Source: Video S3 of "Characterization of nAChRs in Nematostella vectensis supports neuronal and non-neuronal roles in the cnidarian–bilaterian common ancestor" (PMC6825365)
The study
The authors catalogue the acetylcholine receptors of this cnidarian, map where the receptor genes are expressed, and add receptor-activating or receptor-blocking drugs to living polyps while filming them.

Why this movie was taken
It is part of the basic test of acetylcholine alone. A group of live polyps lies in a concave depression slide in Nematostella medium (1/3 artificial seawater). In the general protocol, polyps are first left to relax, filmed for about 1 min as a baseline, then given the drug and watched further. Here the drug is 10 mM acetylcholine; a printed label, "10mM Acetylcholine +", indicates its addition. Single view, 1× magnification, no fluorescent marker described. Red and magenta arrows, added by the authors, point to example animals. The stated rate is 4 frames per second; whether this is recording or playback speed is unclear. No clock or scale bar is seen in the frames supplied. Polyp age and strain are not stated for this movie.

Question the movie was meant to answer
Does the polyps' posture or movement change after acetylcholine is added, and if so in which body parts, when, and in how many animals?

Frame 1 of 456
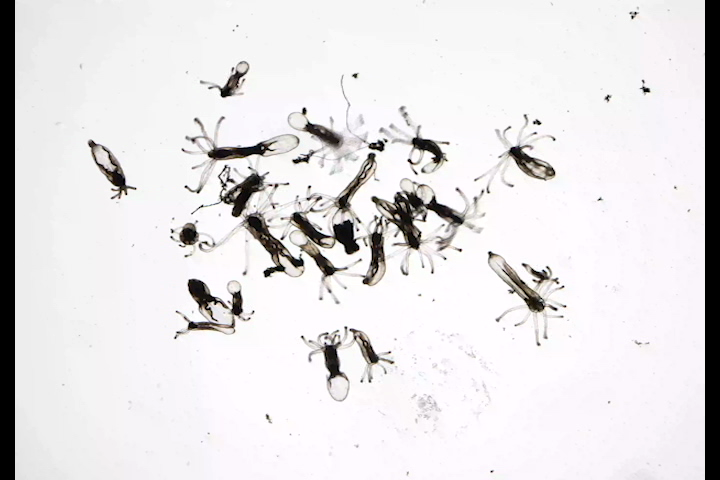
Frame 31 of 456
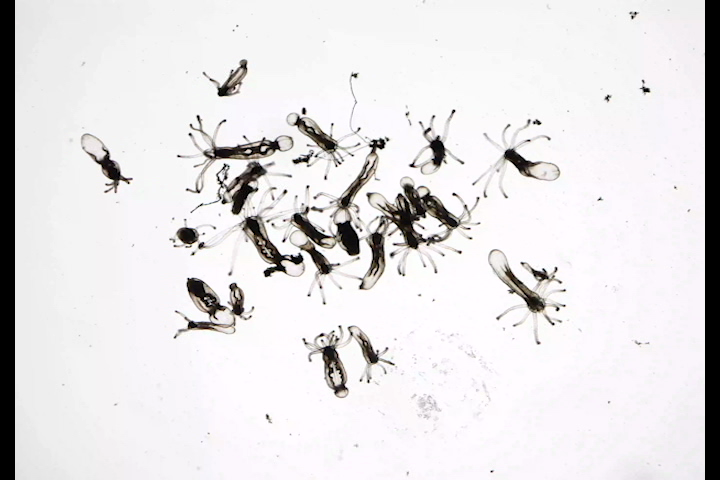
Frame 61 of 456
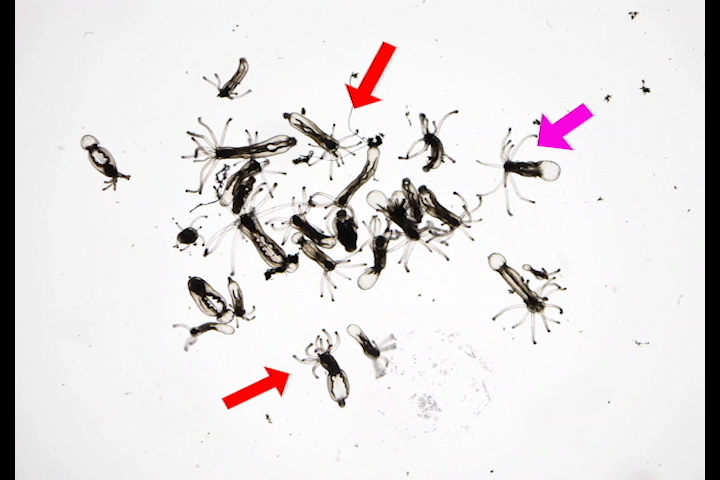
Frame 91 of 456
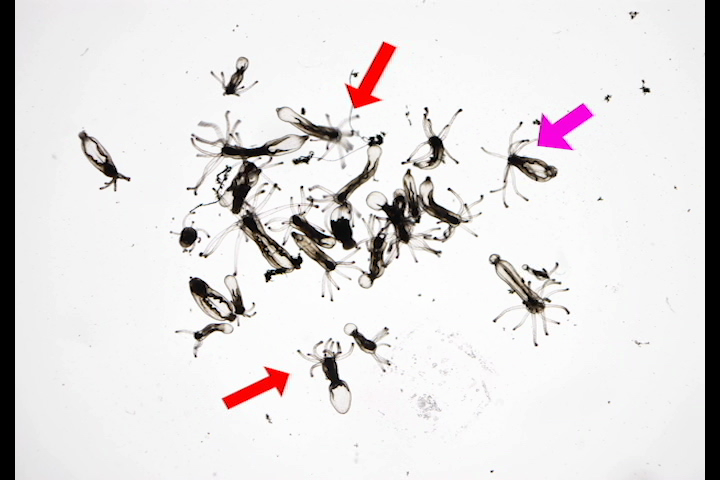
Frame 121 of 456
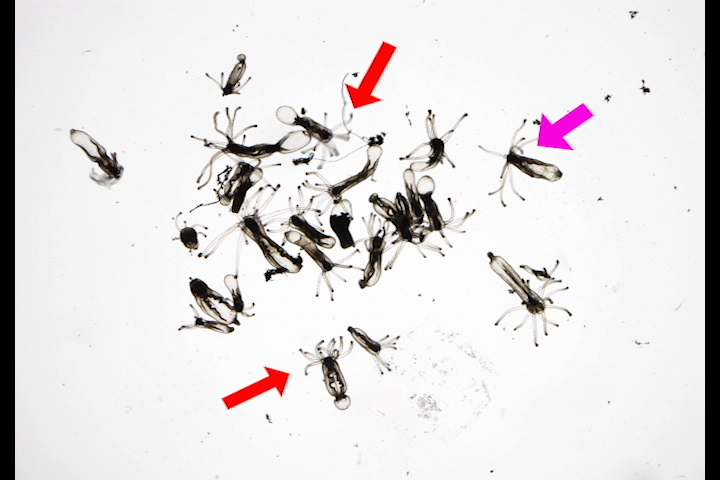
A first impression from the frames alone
Several polyps creep foot-first in different directions while pumping. The summary reports this for two animals, but the first and last sheets suggest more. The upper red-marked polyp and its long neighbour, lying head to foot, slide in opposite directions, each toward its own foot. The lower red-marked polyp moves away in a third direction. Different headings and stationary debris argue against drift or stage movement. The long outlier barely moves although it pumps, so pumping alone is not sufficient. Established: Nematostella burrows foot-first using body-wall peristalsis. Inference: the same waves may produce net crawling on a smooth dish when the foot or column grips; slope of the concave slide or cilia are alternatives.

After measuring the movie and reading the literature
Some pumping anemone polyps creep foot-first
In two movies, 8 of 12 starlet sea anemone polyps that I could score clearly travelled foot-first along their own body axes over a smooth slide while pumping, with or without acetylcholine; whether the pumping drives the travel was not tested directly.

Two tests that a causal claim needs are missing: stopping the waves alone, and a level dish. Locking of travel to the wave was tested and came out positive in only 1 of 8 cases, with a null poorly able to detect it. So the travel is shown; its motor is inferred.

The travel is clear. The movie holds 61 distinct images, and debris stays put to about a pixel. Of seven scored polyps, four clearly move foot-first: lower red by 0.70 body length, the left isolated polyp by 0.66, and, hand-read, the upper red polyp and its long neighbour, which part in opposite directions. The magenta polyp (0.29) and small upper-left polyp (0.19) are weak, partly turning. The long outlier pumps but stays (-0.03). The first reader was right on these and missed the left polyp. In growth medium alone, four of five scored polyps creep 0.40-0.53 body length and one does not. Together 8 of 12 are clear, so acetylcholine is not required. Rates before and after addition match in the two best animals but vary in others, also without drug.

Kymographs suggest how. A ring constriction runs from the column to the foot; the bulb swells ahead of it, the foot tip advances, then slips back partly. In the lower red polyp bulb, foot and mouth all cycle about every 12 images; in the left and magenta polyps only some of these periods agree.

Sliding down the slide is disfavoured rather than excluded. Most main-movie headings are outward, but the touching pair part in opposite directions, and in medium one polyp heads inward while its neighbour heads outward. In the lidocaine movies 0 of 14 feet advance more than 4 px, and with mecamylamine 0 of 6 more than 7 px, though some tracks are short and mouths still swing. I did not measure waves in those movies, and the drugs act broadly, so this fits wave-driven creep without proving it.

The paper reports the waves and their pharmacology and plots the share of animals contracting; I found no displacement. Figs 3 and 4 were not opened as images. The nearest study tracks Nematostella locomotion and says peristalsis often gave little net advance. Foot-first peristaltic burrowing is established knowledge. This is most likely that burrowing action on bare glass: a new case of a known kind, adding a heading, a rough step per wave in two animals, and pumping animals that stay put.

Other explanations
1. Drift or stage movement: debris steady to <=1.3 px, headings differ. <1%.
2. Sliding down the slide's slope: for it, 5 of 7 scored S3 animals shift with cosine >=0.88 to outward from frame centre (including the almost unmoved outlier). Against it, upper red and long neighbour go opposite ways; in S1 one right-hand polyp heads inward (-0.89), its neighbour outward (+1.00), both foot-first. The slide's true slope is unknown. As main cause ~5%; may modulate.
3. Current from the addition: creep precedes it, though the addition displaced some animals. ~2%.
4. Acetylcholine: present in medium only, 4 of 5. ~2%.
5. Ciliary gliding, waves incidental: foot moves with slip rather than steadily; lidocaine animals do not glide, but lidocaine may affect cilia. ~15%.
6. Shape change or turning only: both ends advance in the 8 clear animals; may explain magenta and small upper-left polyps.
7. Towing by neighbours or strands: possible for the touching central pair, not isolated animals. ~5%.

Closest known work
Nearest: PMC4476465 (passages opened). Same: Nematostella locomotion on bare wells tracked by video (188.6 cm by night, 84.5 cm by day), with constant peristaltic movement along the axis named as a movement type; notes that peristalsis and bending often gave little or no net advance. Differs: no foot-first heading or step per wave in the passages returned. Left as new: the heading in 8 of 12 scored animals and a rough step per wave in two.
PMC3467289 (passages opened): circadian locomotion and elongation; no heading or wave coupling there.
PMC10264993 (passages opened): burrower, substrate and fission; no crawling mechanics.
PMC6825365 (source, opened): waves and pharmacology, no displacement found.
Established knowledge, not checked in print: foot-first burrowing by peristalsis and physa inflation. Older mechanics papers outside the searched open set may already describe surface creeping.

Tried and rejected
First automatic track flipped lower red's axis and lost the magenta and small neighbour; redone. Phase-randomised test: 1 of 8 below 0.05, poor null. Lidocaine measurements, mouth/foot px: S6 5/-3, 3/-1, 6/-21, 10/4, 7/-3, 14/-3, -1/-1; S7 all within 4. So two ends are both slightly positive in some (10/4, 2/1), and mouths swing by up to 48 px sideways, without the foot travelling; the -21 foot goes with a shrinking outline. One S6 track has 29 of 50 images. Mecamylamine mouth/foot: -9/7, 35/-3, 6/3, -3/-1, -33/-13, 0/-4; the 35 is bending or shortening; two tracks cover only 37 and 32 of 150 images and one animal was lost. Time per image is undocumented across movies; S6 has fewer images (50), S4 and S7 more (150). Mecamylamine animals are larger. Upper red and long neighbour are hand-read at two times only.

